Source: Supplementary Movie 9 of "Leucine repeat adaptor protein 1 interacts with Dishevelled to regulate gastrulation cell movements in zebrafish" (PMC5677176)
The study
The authors made zebrafish embryos lacking both maternal and zygotic lurap1 (MZlurap1), a gene for an adaptor protein previously studied in cultured migrating cells, and ask what it does in cell behaviour during gastrulation.

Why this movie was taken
It is part of a set of live recordings of single labelled cells in different conditions and tissues. Cells from a labelled MZlurap1 donor were transplanted at sphere stage to the margin of an unlabelled recipient of the same genotype, so that individual cell outlines can be seen against a dark background. This movie shows mutant cells in the neuroectoderm. Green is membrane GFP (cell membrane); red is Histone2B-RFP (nucleus). Single panel, anterior to the top. Imaging was done at about 90% epiboly; the methods give one frame every 15 or 30 s for 15 or 30 min, without saying which applies here. No clock or scale bar is visible.

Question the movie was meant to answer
What shape do these cells have, what does their surface do over time, and is there any preferred direction?

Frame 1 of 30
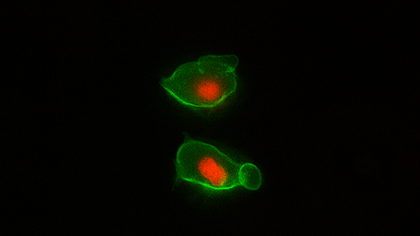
These are two neuroectoderm cells lacking lurap1, sitting among unlabelled mutant neighbours that fill the dark space around them. In normal zebrafish late gastrulation, such cells elongate and align mediolaterally under Wnt/planar cell polarity signalling and crawl between one another, narrowing and lengthening the tissue. In cultured cells, Lurap1 links the kinase MRCK to myosin 18A and supports actomyosin flow behind the leading edge. The movie therefore tests whether cells without it keep their shape, contain their surface and place protrusions along the mediolateral axis, which runs across the field.

Both cells are already protruding and are only moderately elongated, with their long axes roughly mediolateral. The posterior cell carries a smooth, nucleus-free sphere on a narrow neck at one lateral end, while fine filopodium-like spikes extend from the opposite end. The sphere looks like a bleb, where pressure pushes out membrane that has come loose from its cortex; membrane GFP cannot show the actin, and a fragment or overlapping cell remains possible. The anterior cell tapers to a point laterally but bears a broad, blunt lobe on its anterior side. Protrusions thus point in several directions, though one frame cannot establish a bias. The posterior cell's H2B-labelled nucleus is oblong and slightly indented, with no clear mitotic figure.

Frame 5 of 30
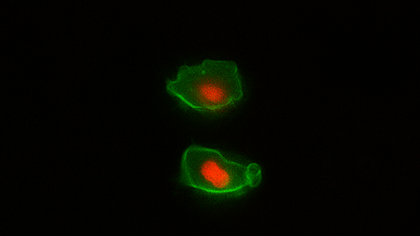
The posterior cell goes through one cycle of blebbing, which supports the bleb reading and makes a detached fragment or overlapping cell unlikely. Its lateral sphere shrinks and wrinkles, collapses by frame 3 into a small knob with concentrated membrane GFP, then swells again from the same end as a multi-lobed bleb. The whole sequence fits within 1 to 2 minutes, depending on the frame interval. In other blebbing cells, actin and myosin reassemble under the detached membrane and pull it back, crumpling the surplus; that probably happens here, so these mutants evidently still retract blebs. Regrowth at the same site suggests a locally weak cortex or membrane attachment.

The anterior cell also withdraws its anterior lobe, then pushes out another broad one there by frame 5. Smaller bulges appear at its lateral corners, so its protrusions are not confined to the mediolateral ends. Both cell bodies stay only moderately elongated, and the posterior cell's nucleus keeps its shape, so the activity is confined to the surface.

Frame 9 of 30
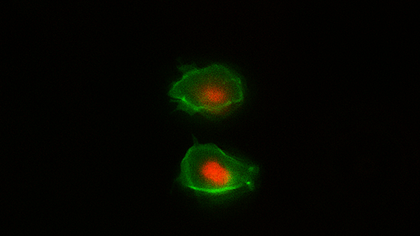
Blebbing moves to the anterior cell as the posterior cell reels its bleb in. In the posterior cell, the multi-lobed bleb shrinks within one frame to a small, intensely GFP-labelled ring, crumples to a knob, and leaves only faint remnants by frame 9. No large bleb replaces it, so that end is not blebbing continuously. The anterior cell loses its broad anterior lobe and inflates two round blebs at the corners of the corresponding lateral end, one after the other. Each is taken back within about two frames, leaving a wrinkled edge, consistent with cortex reforming beneath it.

The opposite ends use a different protrusion: the anterior cell spreads thin, ragged sheets with spikes, and the posterior cell lengthens a filopodium-like spike pointing anteriorly. These are probably driven by actin polymerisation rather than pressure. Protrusion types are thus partly segregated within each cell, but their directions include anterior and posterior as well as lateral. Neither cell body elongates noticeably.

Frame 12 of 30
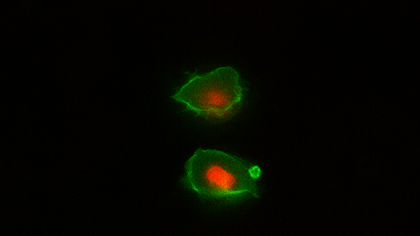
The posterior cell blebs again from the same lateral end, so the quiet spell I described earlier was only a pause in repeated blebbing. A large oval bleb fills within a single frame, then takes two more to shrink to a small, crumpled ring in which membrane GFP is concentrated. Fast filling and slower withdrawal fit pressure-driven inflation followed by contraction of a rebuilt actomyosin cortex, as known from other blebbing cells (10 to 30 s out, 1 to 2 min back; PMC4632591). A short spike at the adjacent posterolateral corner, faintly present before this bleb, lengthens as the bleb shrinks, so this end is not limited to blebbing.

The anterior cell inflates a round bleb and a broader lobe side by side at its corresponding end. The round one is withdrawn into wrinkles, while the lobe and a neighbouring anterior bulge give way to one broad anterolateral lobe, perhaps by merging. Its opposite end pulls in its ragged sheets and tapers to a point.

Both cells thus bleb mainly toward the same side, a hint of shared bias but only in two cells. Neither body elongates appreciably.

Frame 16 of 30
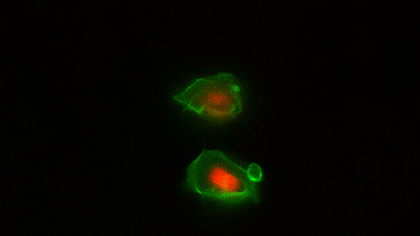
Both cells run further bleb cycles from the same lateral ends, this time nearly together, strengthening the hint of a shared bias, though two cells cannot show whether it is a tissue property. The posterior cell packs its bleb into a compact knob of concentrated membrane GFP; a faint new dome of membrane then rises around the knob and balloons into a large oval within the next frame. A GFP-rich patch stays at the new bleb's posterior edge, so crumpled membrane from the last cycle probably unfolds to supply the new one. By frame 16 the bleb is slightly smaller with a more distinct rim, suggesting withdrawal is starting.

The anterior cell abruptly pushes out a two-lobed bleb, which shrinks to two linked rings and then a knob within two frames. The outer lobe may be a second bleb breaking out of the first, where new cortex was still weak.

Meanwhile the posterior cell extends a thin filopodium-like spike anteriorly, so its finer protrusions are still not confined to the mediolateral axis.

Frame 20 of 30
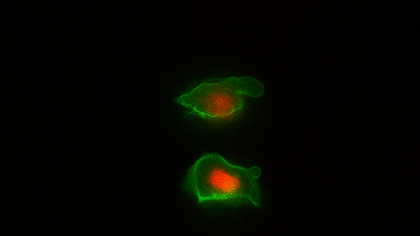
Both cells complete another bleb cycle at their usual lateral ends, so blebbing in these mutants is recurrent and tied to site. The posterior cell crushes its large bleb into a crumpled knob within one frame, as anticipated, and shrinks it further before a small, smooth bleb reopens there by frame 19 and persists at frame 20. Membrane GFP is dense in the shrinking bleb and faint in the new one, which fits folding during retraction and unfolding during inflation.

The anterior cell absorbs its knob, then by frame 20 inflates a large, nucleus-free lobe from its anterolateral corner in a single frame. Such speed favours pressure-driven flow of cytoplasm through a weakened cortex. The lobe lengthens the outline without elongating the rest of the body.

The posterior cell withdraws its anterior spike and holds a tapered posterolateral extension beside its bleb site, possibly attached to an unlabelled neighbour. Thus one lateral end supports both blebs and a steadier protrusion.

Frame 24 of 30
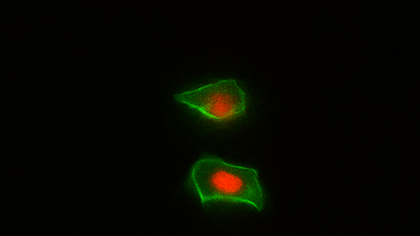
Both cells finish their bleb cycles and are briefly without large blebs, so even a large lobe is fully recoverable without lurap1. The anterior cell's lobe shrinks, then crumples by frame 22 into a small knot of concentrated membrane GFP, and by frame 24 its blebbing end is nearly smooth. The body returns to a moderately elongated teardrop, confirming that the lobe's added length was temporary.

The posterior cell's small bleb, which I described as persisting, was still filling: it peaks at frame 21, then shrinks to a ring, a knob and a blunt corner by frame 24. Its slower growth and smaller peak suggest a weaker pressure drive or earlier cortex repair.

Beside that site, the posterolateral extension broadens into a filled, sheet-like end with a steady tip. This is probably actin-based spreading or anchorage to an unlabelled neighbour, although a focus shift could contribute. Unlike the blebs, it outlasts a cycle.

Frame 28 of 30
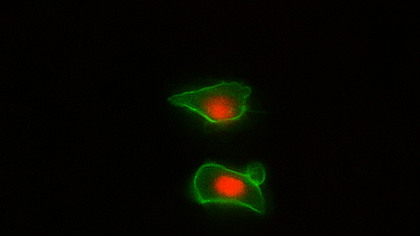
Both cells start blebbing again at their usual lateral ends, but after pauses of different length, so the two are not working to one rhythm. The posterior cell is without a large bleb for three frames (24 to 26), showing only a small bump at its corner in frame 26. It then inflates a large bleb within the next frame; by frame 28 the bleb is slightly smaller with a sharper rim, probably early withdrawal. Return to the same corner after the surface had smoothed over suggests that the site stays locally weak, although nothing here reports cortex or attachment. A GFP-rich line still crosses the bleb's base, suggesting a narrow neck lying outside the focal plane or bleb and body overlapping in depth. The neighbouring posterolateral extension keeps its tip in place, which favours anchorage.

The anterior cell waits about five frames (23 to 27) before a small bleb appears at its anterolateral corner in frame 28. Meanwhile a long, thin filopodium-like spike grows laterally from the same blebbing end by frame 26 and is kept through frame 28. This weakens my earlier idea that protrusion types are segregated to opposite ends. Its opposite taper lengthens slightly, a modest mediolateral extension that may be temporary.

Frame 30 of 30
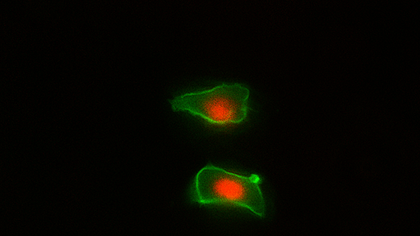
The posterior cell is retracting its latest bleb as the movie ends. The bleb contracts to a thick-rimmed ring, then to a compact knob dense with membrane GFP, again fitting a rebuilt cortex crumpling surplus membrane. The adjacent posterolateral extension holds, so contraction stays local. The anterior cell's small bleb instead widens into a smooth, rounded corner, probably absorbed into the cell edge. Its lateral filopodium-like spike shortens and fades, through retraction or by leaving focus. Its opposite taper broadens and blunts into a ragged, faint sheet with tiny spikes. The tip gives back only part of what it gained by frame 28, so some of the lengthening is still there at the end.

Across the movie, both cells remain only moderately elongated mediolaterally, and bleb repeatedly from corresponding lateral ends, while finer protrusions point more variably. Bleb retraction clearly works without lurap1. Whether its loss causes the blebbing, perhaps by weakening cortex or membrane attachment, needs wild-type neuroectoderm cells for comparison, since wild-type zebrafish gastrula cells of another tissue, the prechordal plate, also bleb (PMC2994655). The shared side needs more than two cells.

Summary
Two lurap1-deficient neuroectoderm cells repeatedly bleb and recover. Their 30 frames span about 7 or 14.5 minutes, depending on whether the interval is 15 or 30 s; 30 s is likelier, because 30 frames would fill a 15-minute recording. Blebs, free of nuclear H2B, can inflate within one frame, then shrink and crumple over about one to three more. In other cells blebs expand in 10 to 30 s and retract in 1 to 2 min (PMC4632591), which also suits 30 s better. Pressure probably lifts membrane from a weak cortex until rebuilt actomyosin pulls it back; neither pressure, actin nor myosin was labelled.

The posterior cell carries a large bleb from the start, collapses it by frame 3, and then peaks again at frames 5, 10, 15, 21 and 27. This is a fairly regular rhythm of four to six frames, with lulls around frames 7–9 and 24–26; frame 30 shows the last crumpling. The anterior cell blebs less regularly from its corresponding end, with a large lobe at frame 20 recovered by frame 24. Filopodium-like spikes and thin sheets, probably actin-driven, arise elsewhere and sometimes beside blebs. The posterior cell's posterolateral extension, clear from frame 12, outlasts several blebs, perhaps through anchorage.

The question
The movie answers partly. Both cells are moderately elongated, roughly mediolaterally. The posterior body stays about 1.4 to 1.7 times longer than wide, counting its blebs. The anterior cell goes from about 1.3 to 1.5 by narrowing, not lengthening, and changing focus could contribute. The two nuclei shift posteriorly together with little change in spacing, so no rearrangement between these cells is seen. Their surfaces are unstable, with recurrent blebs (frames 1, 5, 10, 15, 20–21 and 27–30) and calmer intervals (frames 9 and 24–26). Large blebs favour corresponding lateral ends rather than all directions, but spikes and lobes also point anteriorly (frames 1, 9 and 16). Two cells cannot establish a tissue-wide preference, nor is it known which side is medial.

The study's companion recordings give context, not a control. A wild-type notochord cell is a spindle about three times longer than wide without visible blebs. Two mutant notochord cells are shorter and send out long filopodia, again without clear blebs. Loss of lurap1 thus does not make every cell bleb. Without wild-type neuroectoderm cells, no feature here can be attributed to it.

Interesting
1. The posterior cell reblebs at one corner even after smoothing over (frames 24–27). This could reflect persistently weak membrane–cortex attachment or a mechanically freer neighbour contact. Reduced attachment is enough to increase blebbing in zebrafish prechordal plate cells without a detected change in cortical tension (PMC2994655). Recurrence is clear, its cause here uncertain. Image F-actin, myosin and active ezrin, label neighbours, and locally strengthen attachment.

2. That corner lies beside a steady extension (frames 12–30), so cortical weakness may be very local, with adhesion stabilising membrane next door. Coexistence is fairly certain, anchorage a guess. Image cadherin with labelled neighbours and cut the extension's tip with a laser; recoil would indicate tension.

3. The posterior cell's oblong nucleus turns by roughly 25–30° toward the mediolateral axis, mostly after frame 19, and becomes slightly less elongated. The bleb site shifts anteriorly around it in the same sense, while the opposite posterior corner stays put, so the cell is not simply rotating as a block. The turn is fairly certain in this optical section; tilting through the focal plane could mimic part of it, and its meaning is unknown. Volumetric imaging of chromatin, nuclear envelope and centrosome, with and without myosin inhibition, could show whether cortical forces turn the nucleus.

